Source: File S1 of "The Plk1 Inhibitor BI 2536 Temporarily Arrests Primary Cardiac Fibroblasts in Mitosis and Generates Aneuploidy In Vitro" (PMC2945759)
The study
The authors treat primary cells from the heart ventricles of 1-3 day old rats with BI 2536, a small-molecule inhibitor of the mitotic kinase Plk1. They test what it does to differentiated cardiomyocytes and to the dividing cells that contaminate such cultures, mainly cardiac fibroblasts.

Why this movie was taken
It is the drug-treated half of a pair; File S2 is the untreated control culture. A living culture enriched for cardiomyocytes, but still containing fibroblasts, was filmed by video imaging on a Leica DMIL light microscope. There is one panel, a round field of view with dark corners. No fluorescent marker is described for this movie, so colours do not report any molecule and cell types are not labelled. The usual dose in the study is 100 nM; the dose and length of treatment for this movie are not stated. Frame interval, total real time and scale are not given, and no clock or scale bar is visible in the first and last frames.

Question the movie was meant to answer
What are the contractile activity and appearance of the cells in a culture treated with BI 2536?

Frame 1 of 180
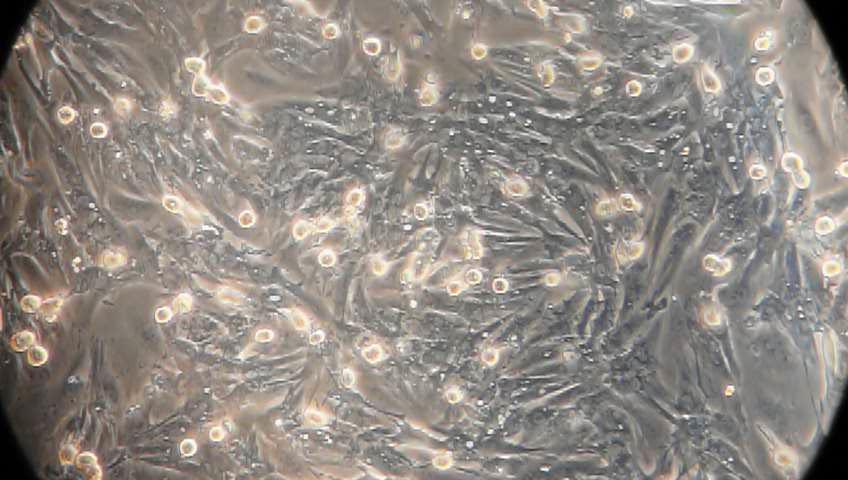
This culture is a near-continuous sheet of neonatal rat ventricular cells. Elongated cells lie side by side in swirling bundles and are probably mostly cardiomyocytes, while broad, thin, pale cells at the sheet's margins look more like spread fibroblasts, though nothing here is labelled. In neonatal cultures generally, each cardiomyocyte beats when an action potential opens L-type calcium channels, calcium triggers further release from the sarcoplasmic reticulum, and sarcomeres shorten until calcium is pumped back; gap junctions pass the excitation on, so connected cells contract together. I know of no established need for Plk1 in that cycle, although Plk1 does help regulate contraction in arterial smooth muscle (PMC12610839), so an effect on myocytes cannot be ruled out in advance. Dividing cells need Plk1 to mature centrosomes and build a bipolar spindle. BI 2536 may therefore separate the two populations: cycling fibroblasts would stall in mitosis, round up and often die, while non-dividing myocytes might keep beating.

The sheet is still attached and spread, with dozens of rounded, phase-bright cells scattered over it singly or in small clusters. Their roundness fits mitotic arrest, but dying or poorly attached cells look the same, and without chromosome detail or the control I can't tell which. Small refractile granules suggest some cell debris. A single frame cannot reveal contraction; rhythmic displacement in later frames would.

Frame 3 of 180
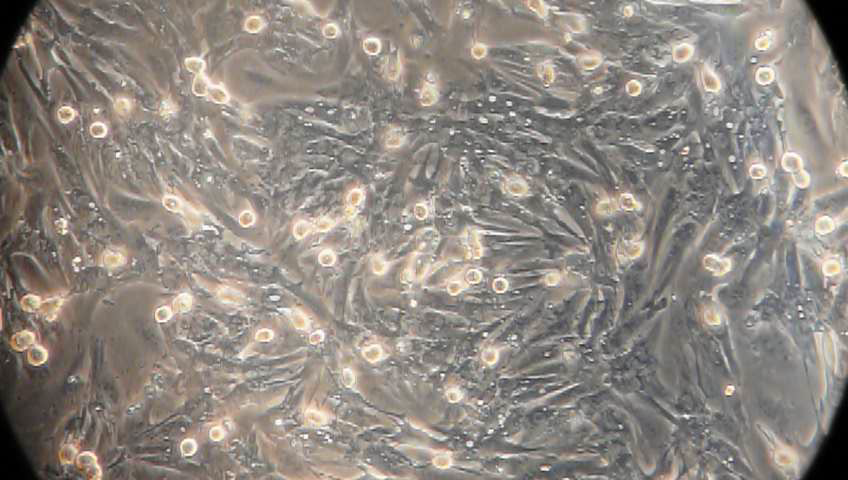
The culture holds one mechanical state over these three frames. The bundles, the rounded cells perched on them and the broad, thin cells keep their positions relative to one another, so no myocyte is visibly shortening or lengthening. The slight shift of a bright cell on one bundle is shared by the whole field and is not a local tug.

Stillness alone doesn't say which state this is. A myocyte pauses twice per beat: at rest, with cytosolic calcium low and sarcomeres long, and briefly at peak shortening, before calcium is pumped back. A coordinated shift of many cells in one direction, then its reversal, would tell which pause this is.

The rounded cells neither divide, flatten nor detach. That fits mitotic arrest, but equally dead or loosely attached cells, and three frames of ordinary video would be far too short to show a mitotic outcome.

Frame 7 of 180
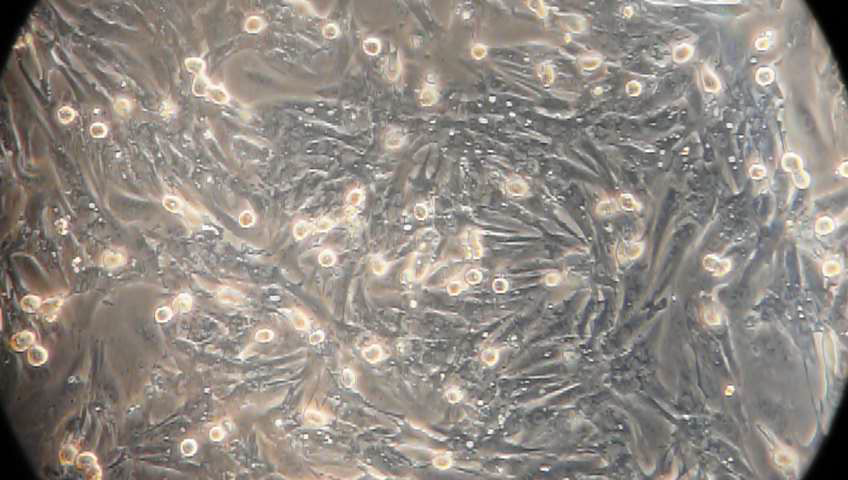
The culture stays mechanically steady over these four frame steps. At the sheet's left edge, the paired rounded cells, the granules and the thin cell's margin keep their spacing, and the central bundles do the same, so no group of myocytes is visibly shortening or letting go.

This steadiness doesn't mean the myocytes are idle. They may be resting between action potentials, or all holding the same degree of shortening while cytosolic calcium is still high; both would look motionless. Weak activity below what can be seen is a third possibility. Movement away from this position, and its speed, would separate them, because neonatal myocytes shorten abruptly and relax more slowly. The rounded cells keep their shape, leaving their identity open.

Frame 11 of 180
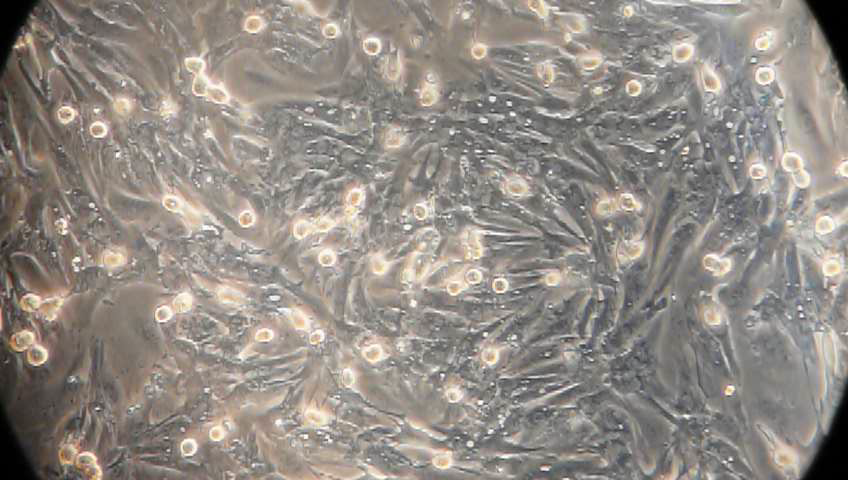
The sheet begins to move. From about frame 9, cells in the left margin and in the central bundles start to creep together, and the perched rounded cells and granules ride along by a very small fraction of a cell diameter. The shift is gradual and involves separate groups at the same time, which a flicker in single cells would not do.

A slow start after a steady hold fits relaxation better than contraction: as the sarcoplasmic reticulum takes calcium back up, cross-bridges detach and the stretched neighbours and attachments pull the myocytes out again. A contraction would normally begin abruptly. The broad, thin cell hardly moves, as expected of a probable fibroblast without organised sarcomeres. The rounded cells neither divide nor flatten, which leaves mitotic arrest and cell death unresolved.

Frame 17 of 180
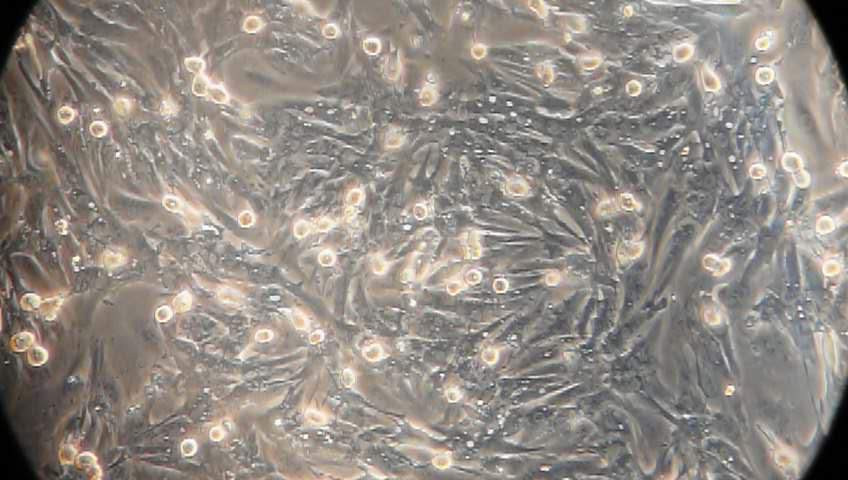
The myocyte network is in its main phase of relaxation. From frame 11 to frame 17 many groups across the sheet lengthen together, carrying the rounded cells perched on them by up to about a twelfth of their own diameter. The rounded cells at the left edge move as well as those over the central bundles, so the activity isn't confined to one patch. The broad, thin cell beside them stays almost still.

The slow, shared movement fits calcium leaving the cytosol in many coupled myocytes at once, after a contraction that was already under way when the recording began. Neighbouring cells move by different amounts and in different directions, because each is pulled by its own bundle and held by its own attachments. The rounded cells neither divide nor flatten, so their identity remains open.

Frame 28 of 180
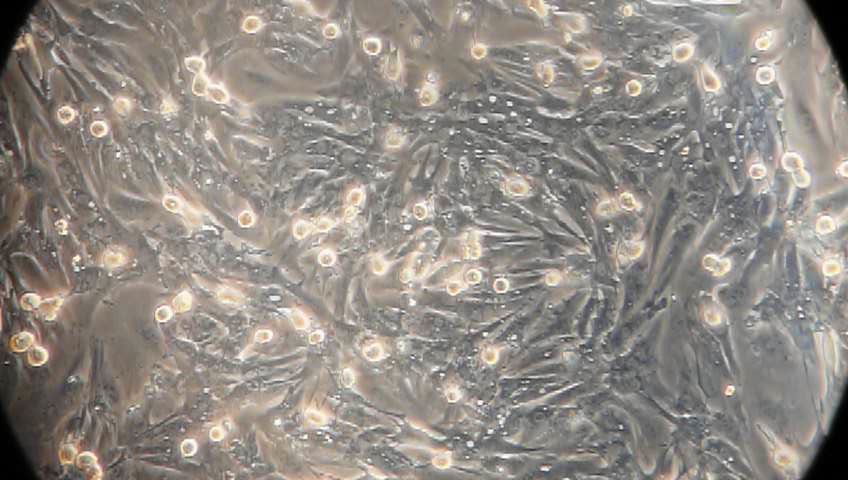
The myocytes finish relaxing and come to rest. Movement continues at a falling rate after frame 17 and has nearly stopped by about frame 25, and the sheet stays still to frame 28. This long tail fits the last calcium being removed while attachments and neighbours return the cells to their resting length.

The steady hold at the start, the slow release and the rest that follows make up the second half of one beat, so beating cells are present in this BI 2536-treated culture. Rounded cells at the left edge and over the central bundles have both changed position, while the broad, thin cell has not, which fits a fibroblast lying among contractile cells. The rounded cells neither divide nor flatten, so mitotic arrest and cell death remain unresolved.

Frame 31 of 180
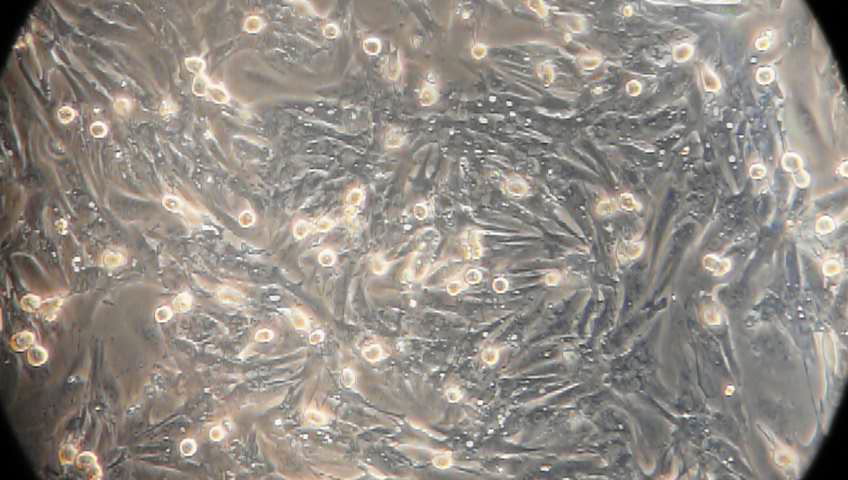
The myocytes contract. The sheet begins to move just after frame 28, and most of this shift is made within two frame steps, with the fastest movement between frames 28 and 30. Rounded cells and elongated cells are pulled by up to about a twelfth of a rounded cell's diameter, in the central bundles and at the left edge alike. The broad, thin cell's margin is barely dragged.

This abrupt onset is what an action potential would produce: calcium enters, the sarcoplasmic reticulum releases more, and sarcomeres shorten together. Separate groups start within about one frame of one another, with no visible wave crossing the field, so excitation spreads through the network faster than this frame rate resolves, probably through gap junctions. BI 2536 at this unstated dose has therefore not silenced the myocytes. The rounded cells are passengers here and keep their shape.

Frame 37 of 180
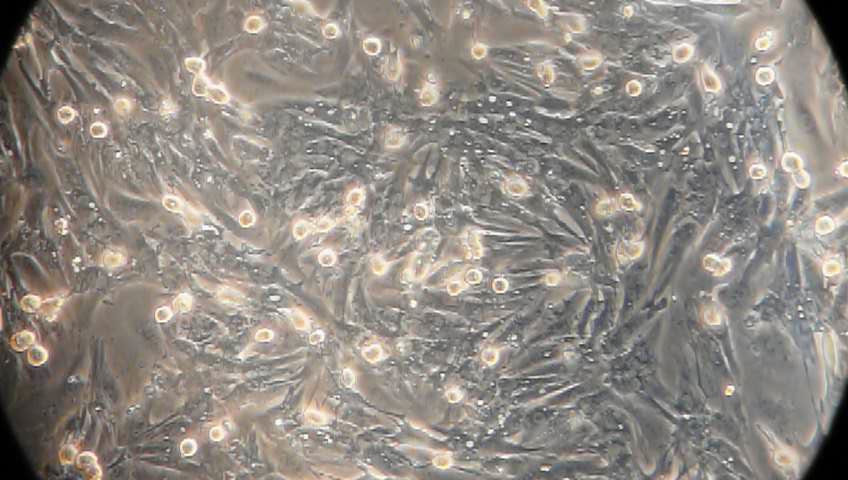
The myocytes complete their shortening and hold it. After the abrupt onset the pull continues more slowly, and by about frames 35 to 37 the sheet is nearly stationary in its contracted position. The slightly altered outlines in the central cluster of rounded cells are part of this, since the bundles beneath drag each cell a little differently.

The plateau means that force, cytosolic calcium and the elastic resistance of attachments and neighbours are briefly in balance. The cells stay attached under this load. The broad, pale cells still scarcely move, which fits probable fibroblasts that lack organised sarcomeres and are only tugged at their edges. The rounded cells neither divide nor flatten.

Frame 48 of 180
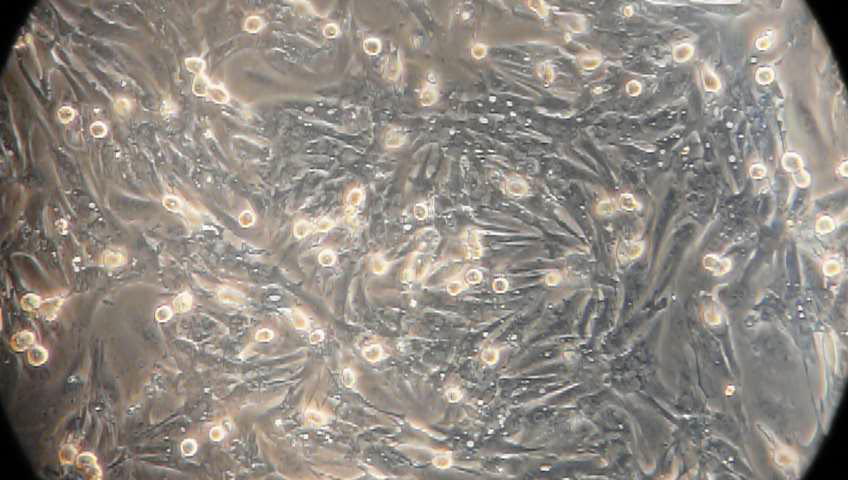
The myocytes hold their contraction for several more frames and then start to relax. The sheet stays at peak shortening until about frame 42, and by frame 48 it has given back about a quarter of the movement. The perched rounded cells act as passive markers: those over the central bundles and several at the left edge are now being carried back.

The slow turn from plateau to relaxation fits calcium re-uptake gradually overtaking release. The recoil runs in the opposite direction to the preceding pull and in the same cells, which excludes drift and flicker as the cause. Neonatal rat cultures can beat about 129 times a minute (PMC3440323), but with the frame interval unknown this beat cannot yet be placed on that scale. The rounded cells neither divide nor flatten.

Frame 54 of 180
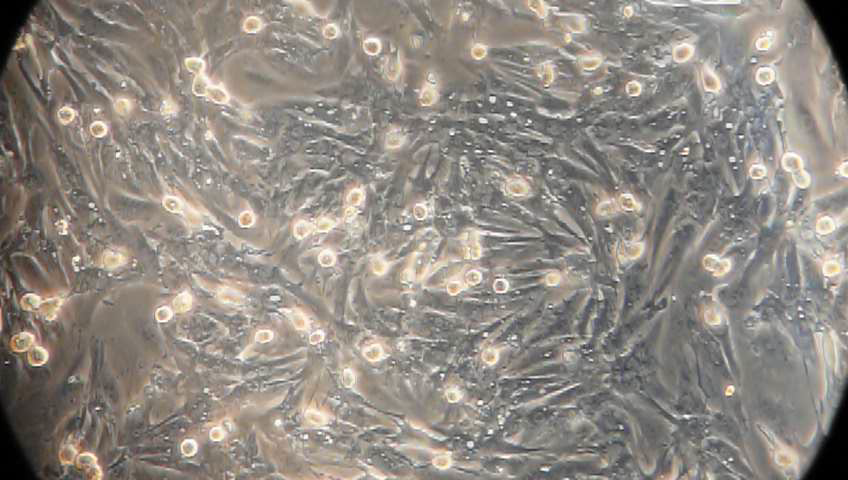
The myocytes are in the fastest part of their relaxation. Half of the shortening has been reversed by about frame 50 or 51, and by frame 54 only about a quarter remains. The perched rounded cells over the upper central sheet move back, and so do several at the left edge, so the recoil isn't local.

The return of the same cells toward their earlier positions is what elastic neighbours and attachments do once cross-bridges let go. The contraction stayed above half its peak for about 21 frames, with a rise much faster than its fall, the expected asymmetry between calcium release and calcium re-uptake. The broad, thin cell keeps still. The rounded cells ride along without dividing or flattening.

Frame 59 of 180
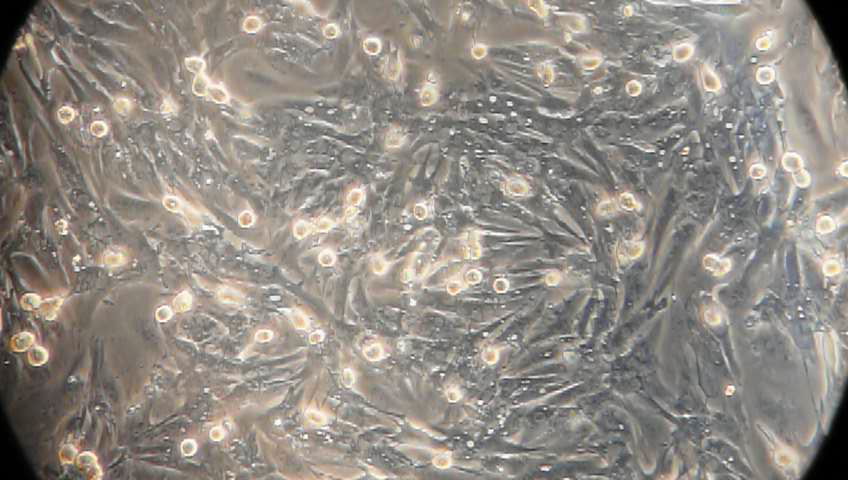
The myocytes are in the last, slow part of relaxation. Movement is now small, and about a tenth of the shortening is left at frame 59. The perched rounded cells over the central sheet and at the left edge are almost back where they sat before the contraction, so the pull was elastic and left no lasting shortening.

Complete recoil means that calcium is being cleared well enough for the sarcomeres to lengthen and that cells and attachments were not torn loose. Near the left margin a defocused body drifts past two rounded cells and blurs their outlines; it is probably a floating cell or debris, and its passage isn't a contraction. The attached rounded cells neither divide nor flatten.

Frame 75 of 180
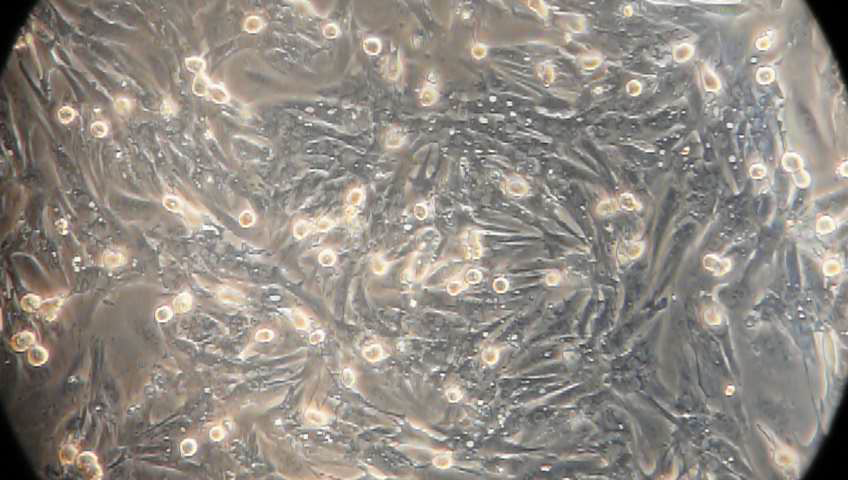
The myocytes rest and then contract again. The sheet finishes relaxing, lies still until about frame 72, and from frame 73 is pulled abruptly, so that by frame 75 it is well into a second shortening. The same rounded cells over the central bundles and at the left edge are drawn in the same directions as before, while the broad, thin cell stays nearly still.

Repetition at the same sites shows a rhythm set by the network's own pacemaking, with excitation again reaching all visible groups within about a frame or two. The rapid phases of the two contractions lie about 45 frames apart. At 30 frames per second that would be about 40 beats a minute, but the true frame rate isn't known. The rounded cells keep their shape and stay attached, so they are probably tethered; this doesn't show whether they are arrested or dying.

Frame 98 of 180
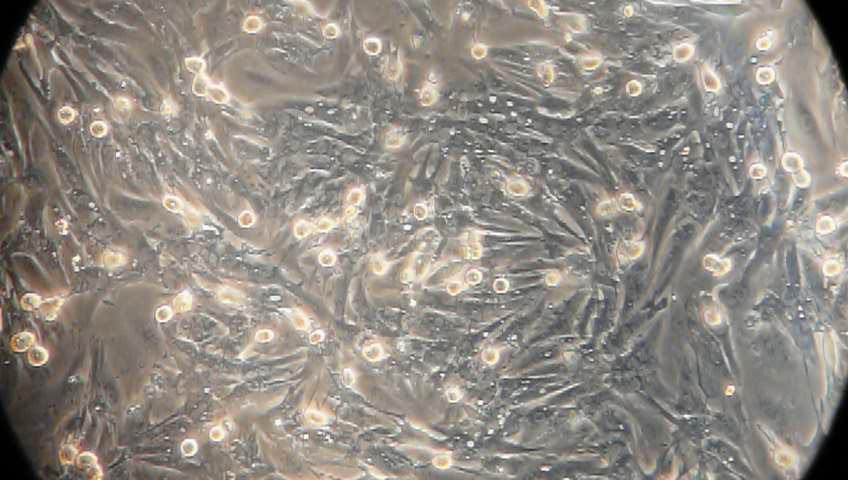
The myocytes complete their second contraction and pass most of the way through its relaxation. Shortening levels off at about frame 80, holds to about frame 87, reverses by half near frame 95, and is down to under a third at frame 98. The looped pair of elongated cells in the upper central bundles moves with it, but so do cells across the sheet, including rounded cells and granules at the left edge.

The second beat repeats the first in size, direction and duration, about 21 frames above half its peak. Such reproducibility suggests that calcium release and re-uptake are stable from beat to beat, with no weak or failed contraction between them. The firmest attachments and the probable fibroblasts set where the pull is small. The rounded cells neither divide nor flatten.

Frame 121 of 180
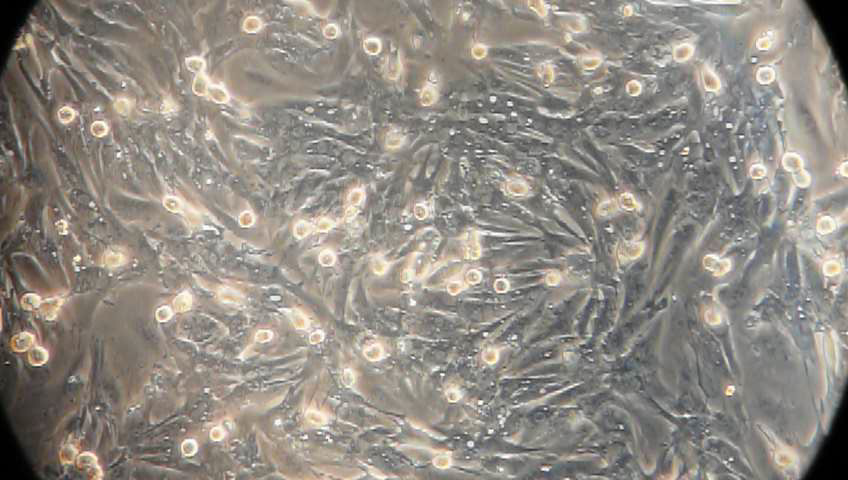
The myocytes finish relaxing and then rest. The last movement fades by about frame 107, and from there to frame 121 the sheet is still, including the looped pair in the upper central bundles and the rounded cells at the left edge. The residual changes in outline early in this stretch are the end of the recoil.

This is diastole: cytosolic calcium is presumably low, the sarcomeres are long, and nothing between the beats suggests a patch firing on its own. The whole network waits for the next pacemaker impulse. The resting positions match those before the last contraction, so no shortening has accumulated. The sheet stays spread and the attached rounded cells neither divide nor detach, which adds nothing on their fate under BI 2536.

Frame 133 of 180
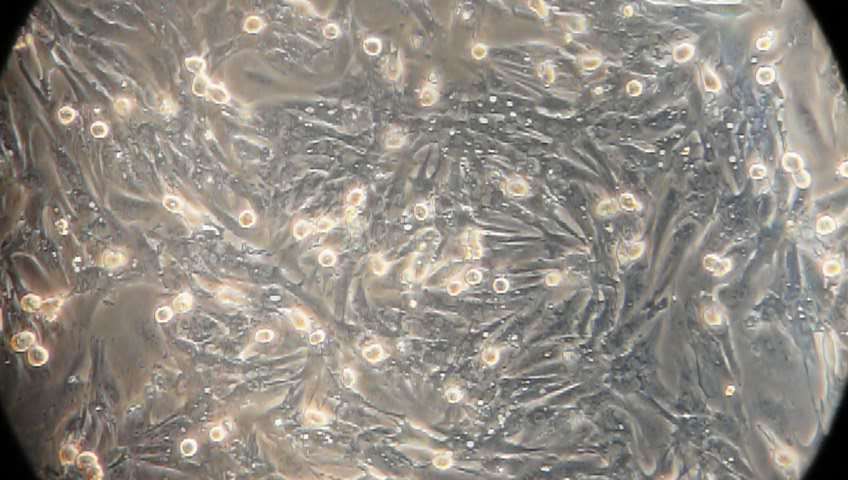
The myocytes rest until about frame 130 and then contract for a third time. From frame 131 the sheet is pulled abruptly, and by frame 133 rounded cells over the central bundles and at the left edge have been drawn along the same directions as in the two earlier beats. The broad, thin cell's margin again moves little.

This contraction comes about 58 frames after the second, whereas the second followed the first by about 45. The pacemaking is therefore repetitive but uneven. Differences in how fast pacemaker cells reach threshold would explain this, and one longer pause cannot be blamed on the drug. Excitation still reaches separate groups within about a frame or two, so the network remains coupled. The unchanged rounded cells say little about whether they are arrested or dying.

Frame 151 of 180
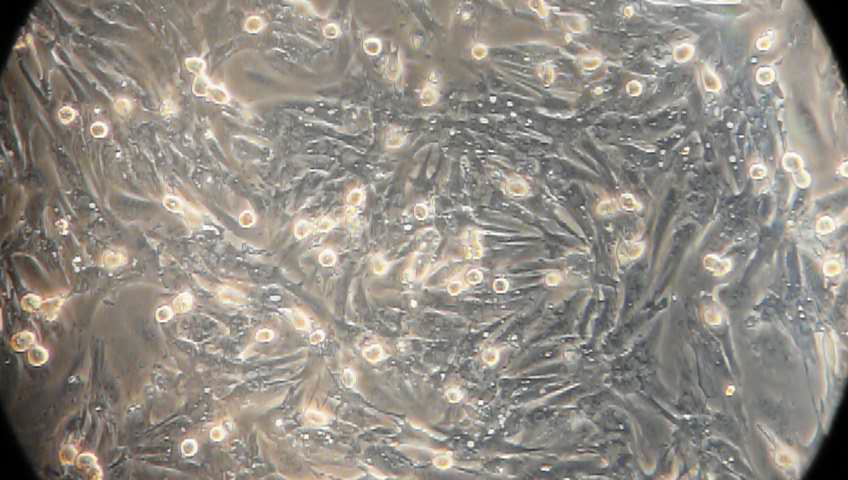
The myocytes reach their third peak and begin to relax. Shortening levels off by about frame 140, holds for several frames, and starts to reverse at about frame 147; at frame 151 roughly a quarter has been given back. The looped pair in the upper central bundles and the perched rounded cells shift with it, and so do the rounded cells at the left edge.

The third contraction is as large as the earlier ones and again holds a plateau before a slow release, so calcium cycling and force show no rundown over the beats recorded so far. The probable fibroblasts at the margin are only slightly tugged. The rounded cells neither divide nor detach, leaving their identity unresolved.

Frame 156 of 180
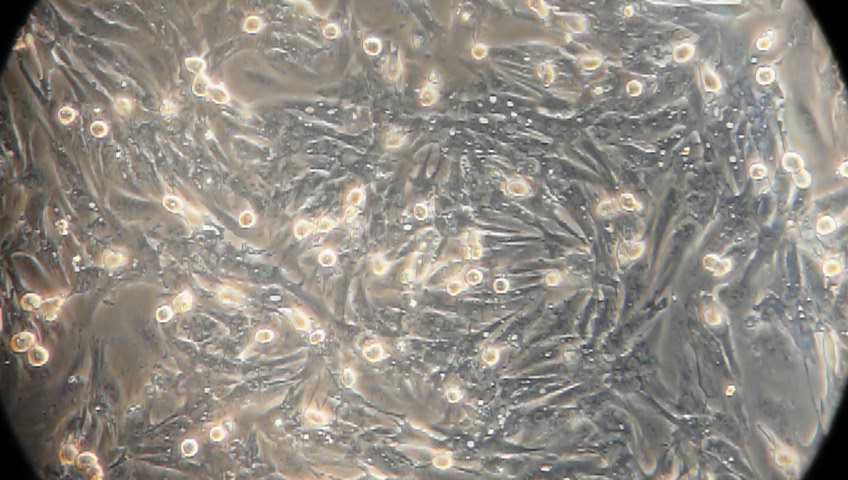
The myocytes are in the fastest part of the third relaxation. Between frames 151 and 156 the remaining shortening drops from about three quarters to about a third, passing half at about frame 154. The narrower look of the looped pair in the upper central bundles and the altered outlines in the cluster below it belong to this recoil. Rounded cells at the left edge return at the same time, while the broad, thin cell hardly moves.

The sheet-wide return fits calcium being pumped back in many coupled myocytes together, with stretched attachments restoring their length. The contraction lasted about 21 frames above half its peak, like the two before it. The rounded cells are carried along and neither divide nor detach.

